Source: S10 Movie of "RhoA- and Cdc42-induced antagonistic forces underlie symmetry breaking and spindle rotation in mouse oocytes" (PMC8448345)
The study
The authors take mouse oocytes arrested in metaphase II, activate them with ethanol so that they resume meiosis II without sperm, and film them live to study which forces act on the spindle and chromosomes during the division.

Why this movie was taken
Cdc42 is a GTPase known to promote the build-up of F-actin at the cortex near the chromosomes in metaphase II. Here it is inhibited with a dominant-negative form, Cdc42T17N. Three activated oocytes are shown side by side: left, control (H2B-mCherry alone); middle and right, two different oocytes expressing H2B-mCherry plus Cdc42T17N. Yellow is H2B-mCherry (DNA), a maximum projection of 20 confocal planes; grey is brightfield, a single plane. 20× objective, 37°C, one image every 2 min; the printed clock runs from 0 to 88 min. Scale bar 10 µm.

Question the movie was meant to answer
When Cdc42 is inhibited, how do the DNA, the cytoplasm and the shape of the oocyte behave after activation, compared with the control?

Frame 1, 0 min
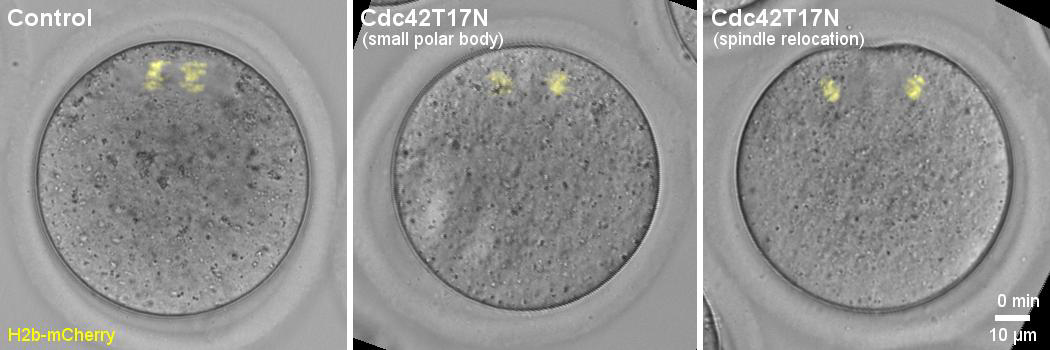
Each cell is a mouse egg inside its zona pellucida, and all three have already left metaphase II: H2B-mCherry marks two separated sets of sister chromatids, so these eggs are in anaphase II. Ethanol supplies the calcium rise that sperm would normally trigger; from other work, this activates APC/C, which destroys cyclin B and securin and frees separase to cut cohesin.

In every egg both chromatid sets lie just under the same stretch of cortex, so the spindle is still parallel to the surface. Normally it then rotates, one set is expelled in a small second polar body, and the other stays in the egg. Chromatin is known to send a Ran-GTP signal that, partly through Cdc42 and Arp2/3, builds a cortical F-actin cap. Actin flow from that cap can stream cytoplasm and push the spindle, while myosin II contracts the cortex and furrow. Cdc42T17N tests what remains without Cdc42 activity.

The chromatid sets are about 11 µm apart in the control, 16 µm in the middle egg and 24 µm in the right one. This may only reflect different progress through anaphase. The eggs are still nearly round, with no polar body bulge; the right egg's cortex is slightly flattened over the spindle, while its far side is smooth and its granules are evenly spread.

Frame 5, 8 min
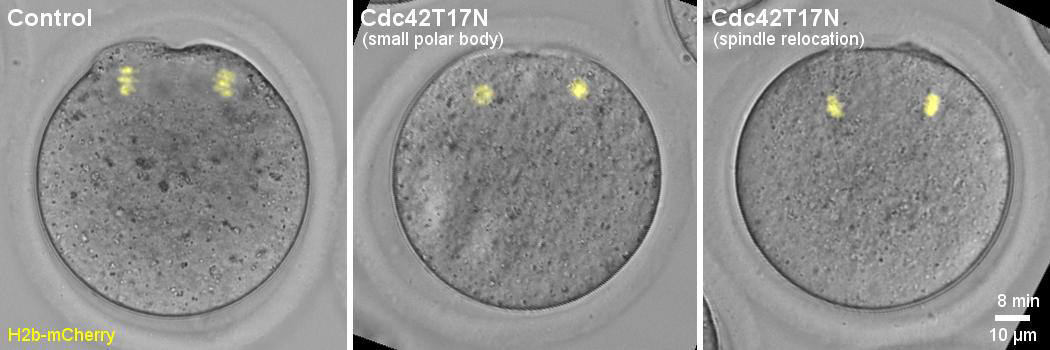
All three eggs have driven their sister chromatids apart to about 28 µm, so the spacing differences at 0 min mainly reflected timing and Cdc42 inhibition does not stop segregation. The control gains about 17 µm, fastest in the first 2 min, as expected when anaphase B elongation nears its end.

The cytoplasm now streams in every egg: granules between the chromatid sets move inward, away from the cortex over the midzone, while those along the flanks return toward it. The inward stream runs at 0.6-0.8 µm/min in the right egg from the start, and reaches about 0.5-0.6 µm/min in the middle egg and control after 4 min. In metaphase II, actin cap flow is known to stream central cytoplasm the opposite way, toward the cap (PMC4966953).

In the control, the stream starts as the cortex over the midzone flattens and dents between two bulges, probably a one-sided furrow where the midzone activates RhoA and myosin II. The Cdc42T17N eggs only flatten or wrinkle there, so weak contraction may be enough to reverse the flow. Their sets move inward by about 3 µm (middle) and 5 µm (right), in the right egg at nearly the speed of nearby granules, so the stream probably carries them. No spindle has rotated yet.

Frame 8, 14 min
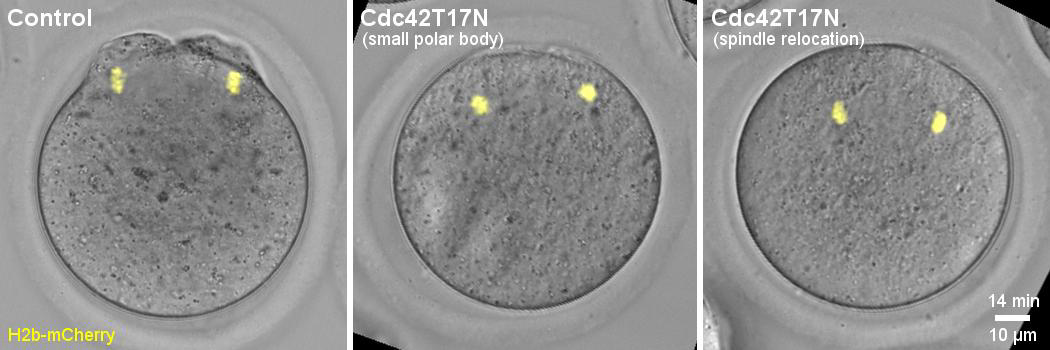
All three eggs are still separating their chromatids, but now slowly, consistent with late anaphase B: the H2B-mCherry sets are about 33 µm apart in the control, 31 µm in the middle egg and 29 µm in the right one. All three also keep streaming, at roughly 0.4-0.6 µm/min inward between the sets and back along the flanks.

The control enlarges both cortical bulges around the notch, and its chromatid sets stay level at their bases although granules below them flow inward. Something therefore holds them near the cortex, probably the actin-rich bulges that each set induces. Neither bulge has been chosen for expulsion yet.

The Cdc42T17N eggs make no bulges. The right egg loses its wrinkled flat patch and rounds up, while one set sinks about 2 µm and the other about 5 µm along with the stream. In another movie of this study, a Cdc42T17N egg also given a ROCK inhibitor hardly streams and its spindle sinks only about 5 µm in 106 min. Carriage by a contraction-driven stream, without a cortical hold, is therefore the likeliest cause here.

The middle egg begins to tilt: one set deepens while the other stays about 8 µm from the cortex. Some tilting therefore seems possible without bulges.

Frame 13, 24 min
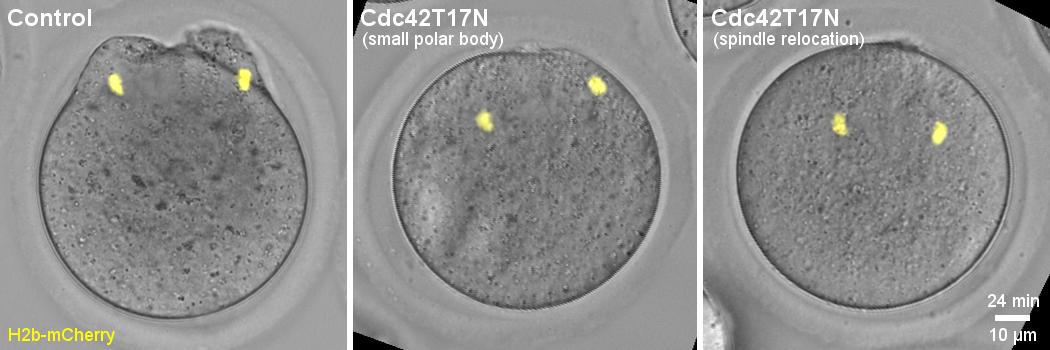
All three eggs are now in late anaphase or telophase II, and the main change is in how each spindle sits. The middle Cdc42T17N egg rotates its spindle without any bulge, mostly after 18 min: one H2B-mCherry set rises from about 7-8 to 5 µm below the cortex while its partner sinks about 4-5 µm, taking the tilt from roughly 7° to 18°. The sinking partner follows the inward stream, which weakens from about 0.3 to 0.15 µm/min. The rising set moves outward against nearby granules, so the stream alone cannot explain the turn; residual cortical actomyosin may pull this set, with the midzone coupling the two.

The right egg's sets sink together by about 3 µm, still some 28-29 µm apart and little tilted. They move at 0.3-0.35 µm/min, close to the 0.2-0.3 µm/min of nearby granules, so inward cytoplasmic drag is the likeliest cause and elongation is not needed.

The control keeps streaming inward beneath its notch at 0.2-0.35 µm/min and starts to break symmetry. One bulge grows taller and its chromatid set moves outward, while the opposite bulge flattens and its set drops about 1 µm. Tilt is still only a few degrees, so choice of the polar body side is probably just beginning.

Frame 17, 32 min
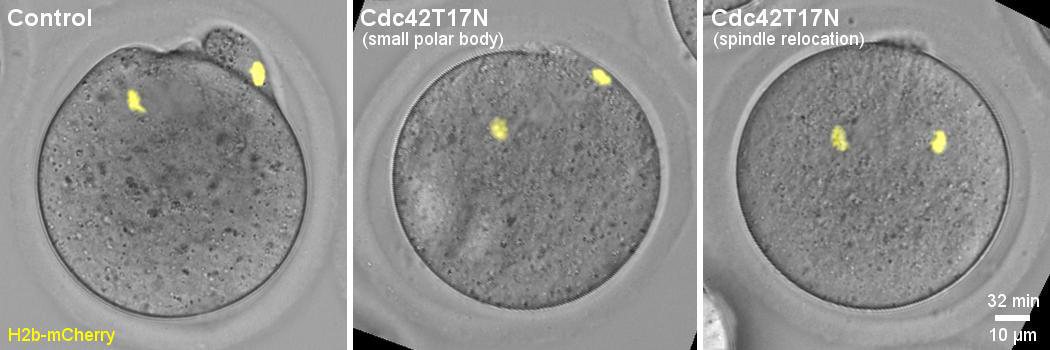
The control has now chosen its polar body side. H2B-mCherry sets stay about 36 µm apart, so elongation has essentially stopped, yet the spindle tilts from about 2° to 13°, mostly after 26 min. The outer set moves about 4 µm into the growing bulge, the inner set drops about 5 µm and shifts toward the polar body side, and the opposite bulge relaxes into the egg's contour.

The control's stream has become lopsided at the same time. Its strongest current, about 0.5 µm/min, sweeps from the notch toward the polar body side and then inward, with a return swirl on the inner set's flank. The inner set travels in the same direction, so furrow contraction and the stream it drives probably turn the spindle together. In other work, blocking myosin II contraction left anaphase II spindles parallel (PMC3179692).

The middle Cdc42T17N egg keeps rotating, from 18° to 27°, although its inward stream fades below 0.1 µm/min. One set reaches the cortex and flattens along it while the other lies about 4 µm deeper. Still without a bulge, this supports a local cortical pull rather than the stream.

The right egg's sets sink about 4 and 3 µm at constant spacing, in an inward stream near 0.45 µm/min.

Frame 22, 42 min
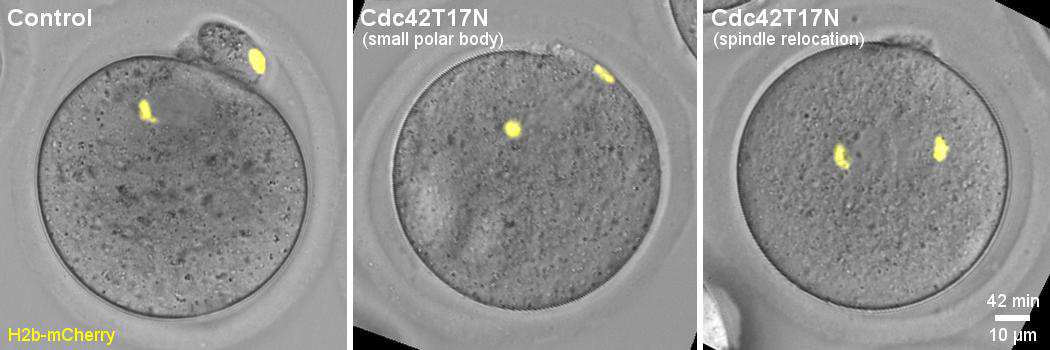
The control has almost finished pinching off its polar body. The outer H2B-mCherry set rises another 4 µm with the protrusion, while the inner set moves about 4 µm deeper and toward the polar body side, then stalls after 38 min. The spindle tilts from about 13° to 24° at nearly constant length. The egg contour closes beneath the polar body as the whole cytoplasm swirls, inward beneath the furrow at about 0.5 µm/min and weakening to about 0.25 by 40 min. Furrow ingression and this flow probably drove most of the turn. Abscission itself is not resolved.

The middle Cdc42T17N egg rotates more slowly, from 27° to 31°, with its cytoplasm almost still. Its cortical set lies flat against the membrane; the inner set shifts 4 µm toward its partner's side, shortening the spindle from about 33 to 30 µm, and becomes compact and round. By 40-42 min a thin wedge of clear cytoplasm appears beside the cortical set, perhaps the start of a protrusion.

The right egg's sets sink by about 5 and 2 µm, still 29 µm apart. Over the first 42 min its spindle has moved inward about 18 µm and granules in the core about 20-24 µm, while flank granules moved 8-16 µm the other way. The spindle is thus carried by a circulating cytoplasm.

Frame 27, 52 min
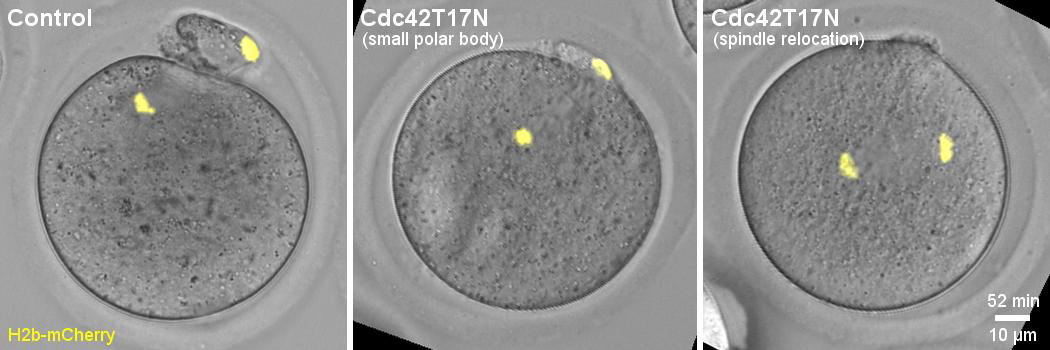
The middle Cdc42T17N egg now bulges around its cortical chromatid set, late and on a small scale. From about 44-46 min a shallow, clear protrusion thickens beside and around that H2B-mCherry set, which moves outward by 1-2 µm, while its partner moves about 2 µm deeper and 3 µm toward the same side. The spindle turns from about 31° to 41° at nearly constant length. Most of the earlier rotation came before this, so a large bulge was not needed to start it; residual furrow contraction may now drive both bulging and turning.

The right egg's spindle stops sinking as a unit just as its stream dies: the inward flow falls from about 0.25 µm/min to nothing measurable by 48-50 min. Its deeper set drops another 2-3 µm, but the other shifts about 2 µm sideways without sinking, raising the tilt from about 4° to 10°. The nearby cortex flattens over a granule-poor zone, perhaps from late, weak contraction, although that set still lies about 16 µm below the surface.

The control's inward stream also fades, from about 0.35 µm/min to almost zero by 48 min. Its polar body lifts outward and its inner set drifts about 2 µm back toward the cortex, which fits the end of the inward push.

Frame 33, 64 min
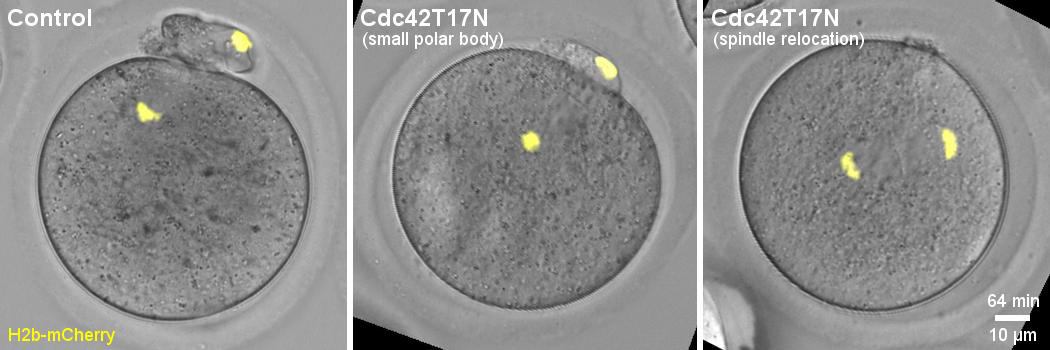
The middle Cdc42T17N egg now packages one chromatid set into a small polar body. Between about 54 and 64 min, the shallow bulge closes around that H2B-mCherry set and a membrane contour appears beneath it. Its spindle turns only from about 41° to 44°, still about 30 µm long, so rotation was nearly complete before this packaging. A new slow stream, up to about 0.3 µm/min, runs inward from the cortex beside the small polar body. This fits a furrow that can still contract with Cdc42 inhibited, perhaps through RhoA and myosin II, but it encloses less cytoplasm than in the control. Complete cytoplasmic separation cannot be judged here.

The right egg holds both sets deep inside, about 29 µm apart and shifted by only 1-2 µm, and its inward stream has stopped. The nearby cortex rounds slightly without furrowing, so its late flattening led to no extrusion. In other work, anaphase spindles placed deep in mouse eggs induced no furrow (PMC3179692), so this midzone is probably too far away to signal to the cortex.

The control's polar body forms a clear rounded lobe beneath its chromatin, fitting late cytokinesis. Its inner set sinks about 2 µm again with only weak streaming, so the earlier outward drift was not lasting.

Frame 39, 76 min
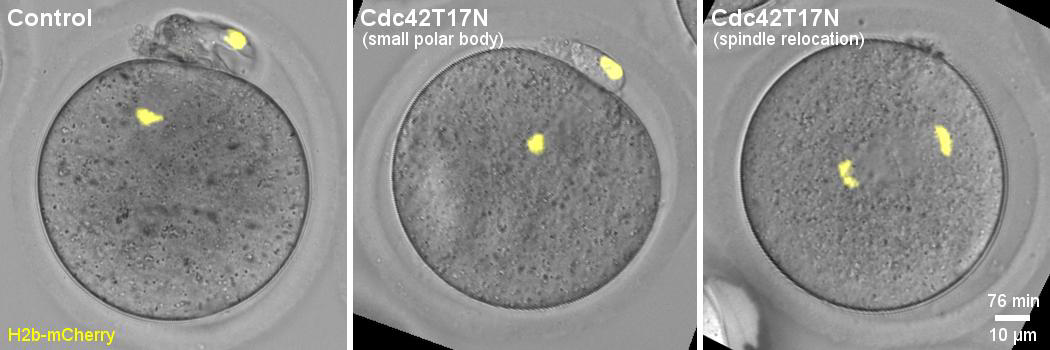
The right Cdc42T17N egg is turning its internal spindle rather than moving either H2B-mCherry set to the surface. Its tilt rises from about 13° to 19°, mostly after 70 min, at a constant length near 29 µm. The deeper set swings about 2 µm, while its partner drifts about 2 µm, mainly inward, so the spindle centre creeps closer to the middle of the egg. Each set moves in much the same direction and at much the same speed as the granules around it, about 0.2 µm/min, in a slow swirl. Cytoplasmic drag can therefore account for the turn. A granule-free zone crossed by a faint line persists between the sets, probably the microtubule midzone, which would explain why they still turn as one rigid unit. The cortex makes no furrow, so both sets remain in the egg.

The middle egg keeps its small polar body, now more sharply outlined, and a stream of about 0.3 µm/min still runs inward from beside it. Both its sets shift about 1.5 µm together, so the spindle has stopped rotating.

The control's polar body changes shape and its chromatin becomes compact and rounder, while its inner set sinks only 1-2 µm and its cytoplasm barely streams. No egg shows a clear pronucleus yet.

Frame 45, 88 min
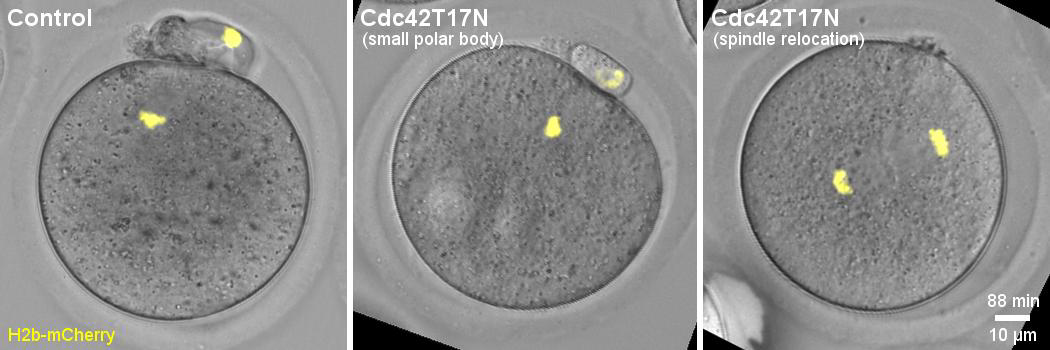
The middle Cdc42T17N egg leaves telophase first in its small polar body. There the H2B-mCherry mass opens into a hollow form by about 80-82 min, then spreads and dims from 84 min, fitting chromatin decondensation and probably nuclear assembly. Its inner set stays compact but, mostly after 80 min, moves about 6-7 µm toward the polar body, while the polar body chromatin shifts about 3 µm toward the egg, cutting the separation from about 30 to 22 µm. Granules around the inner set drift the other way, away from the polar body, so the stream does not carry it. The old spindle no longer acts as a rigid spacer; its midzone has probably shortened or come apart, and cortical attraction or microtubule forces may pull the set outward.

The right egg keeps both sets inside, about 30 µm apart with a faint midzone between them, as tilt rises only from about 19° to 22° in a weak swirl. The control's inner set hardly moves and stays condensed.

Cdc42 inhibition thus spared segregation and inward streaming here, but was accompanied by late, small extrusion in one egg and none in the other. In earlier work, 47 of 55 activated Cdc42T17N eggs extruded no polar body within two hours (PMC3690527).

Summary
Ethanol-activated eggs must segregate sister chromatids, then turn a spindle lying parallel to the cortex so that one set leaves in a polar body. Anaphase was under way at 0 min. All three eggs separated their H2B-mCherry sets to about 28 µm by 8 min, and all three streamed cytoplasm inward between the sets and back along the flanks. The control raised two cortical bulges around a notch (14 min), then kept one. Its spindle tilted mostly after 26 min while the stream became lopsided and the other bulge collapsed, and the polar body was nearly pinched off by 42 min. Chromatin signalling to the cortex, furrow contraction and the resulting stream probably did this together.

The middle Cdc42T17N egg rotated without early bulges, from about 7° at 16-18 min to 31° at 42 min. It bulged clearly from about 44-46 min and enclosed a small polar body by 60-64 min. The right egg's spindle was carried inward about 18 µm by 42 min, stopped as its stream died near 48-50 min, then turned slowly inside. Both sets were still there at 88 min.

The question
DNA: with Cdc42T17N it still segregates (0-14 min). One egg brings a chromatid set to the cortex without a bulge and extrudes it late in a small polar body (64 min). The other carries its whole spindle inward (0-42 min) and extrudes nothing (88 min).

Cytoplasm: it streams inward from the cortex over the midzone in control and treated eggs alike, at about 0.3-0.8 µm/min, opposite to the flow known in metaphase II (PMC4966953). The stream lasts to about 48 min in the control and right egg but fades by about 30 min in the middle one. Cdc42 activity is therefore probably not needed for this reversal. In other movies of the study, a ROCK inhibitor, with or without Cdc42T17N, and a PLK1 inhibitor remove the inward stream, which points to furrow contraction as its source.

Shape: neither treated egg makes the control's paired bulges (14 min); both only flatten or wrinkle early on. Cdc42-dependent actin probably raises the bulges and holds the sets at the cortex against the stream. F-actin and Cdc42 activity are not measured here, but Cdc42T17N is known to remove the actin cap while sparing the basal cortical layer, and 47 of 55 such eggs made no polar body within two hours (PMC3690527). How often each outcome seen here occurs stays open.

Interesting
1. The middle egg rotated before it bulged. One set moved outward against the nearby flow, and rotation continued after the stream had faded. Residual cortical pulling on one set may break symmetry. The order of events is clear; the cause is a guess. Imaging F-actin and myosin II, then cutting the cortex beside one set with a laser, would test it.

2. The right egg's spindle moved inward at nearly constant length, at about the speed of nearby granules, and stopped when the flow stopped. Drag by the stream is the likeliest cause, though motion together does not prove which drives which. A faint line, probably the midzone, lasted to 88 min. I am confident of the movement, less so of the midzone. Tubulin imaging and blocking contraction midway would test both.

3. In the middle egg, polar body chromatin became hollow and dim from about 80 min while its inner set stayed compact and moved 6-7 µm toward it, against the local flow. The small compartment may leave M phase earlier, or focus may contribute to the dimming; cortical attraction or microtubules may move the inner set. I am moderately sure. A nuclear envelope marker and a CDK1 activity sensor in more eggs would tell.

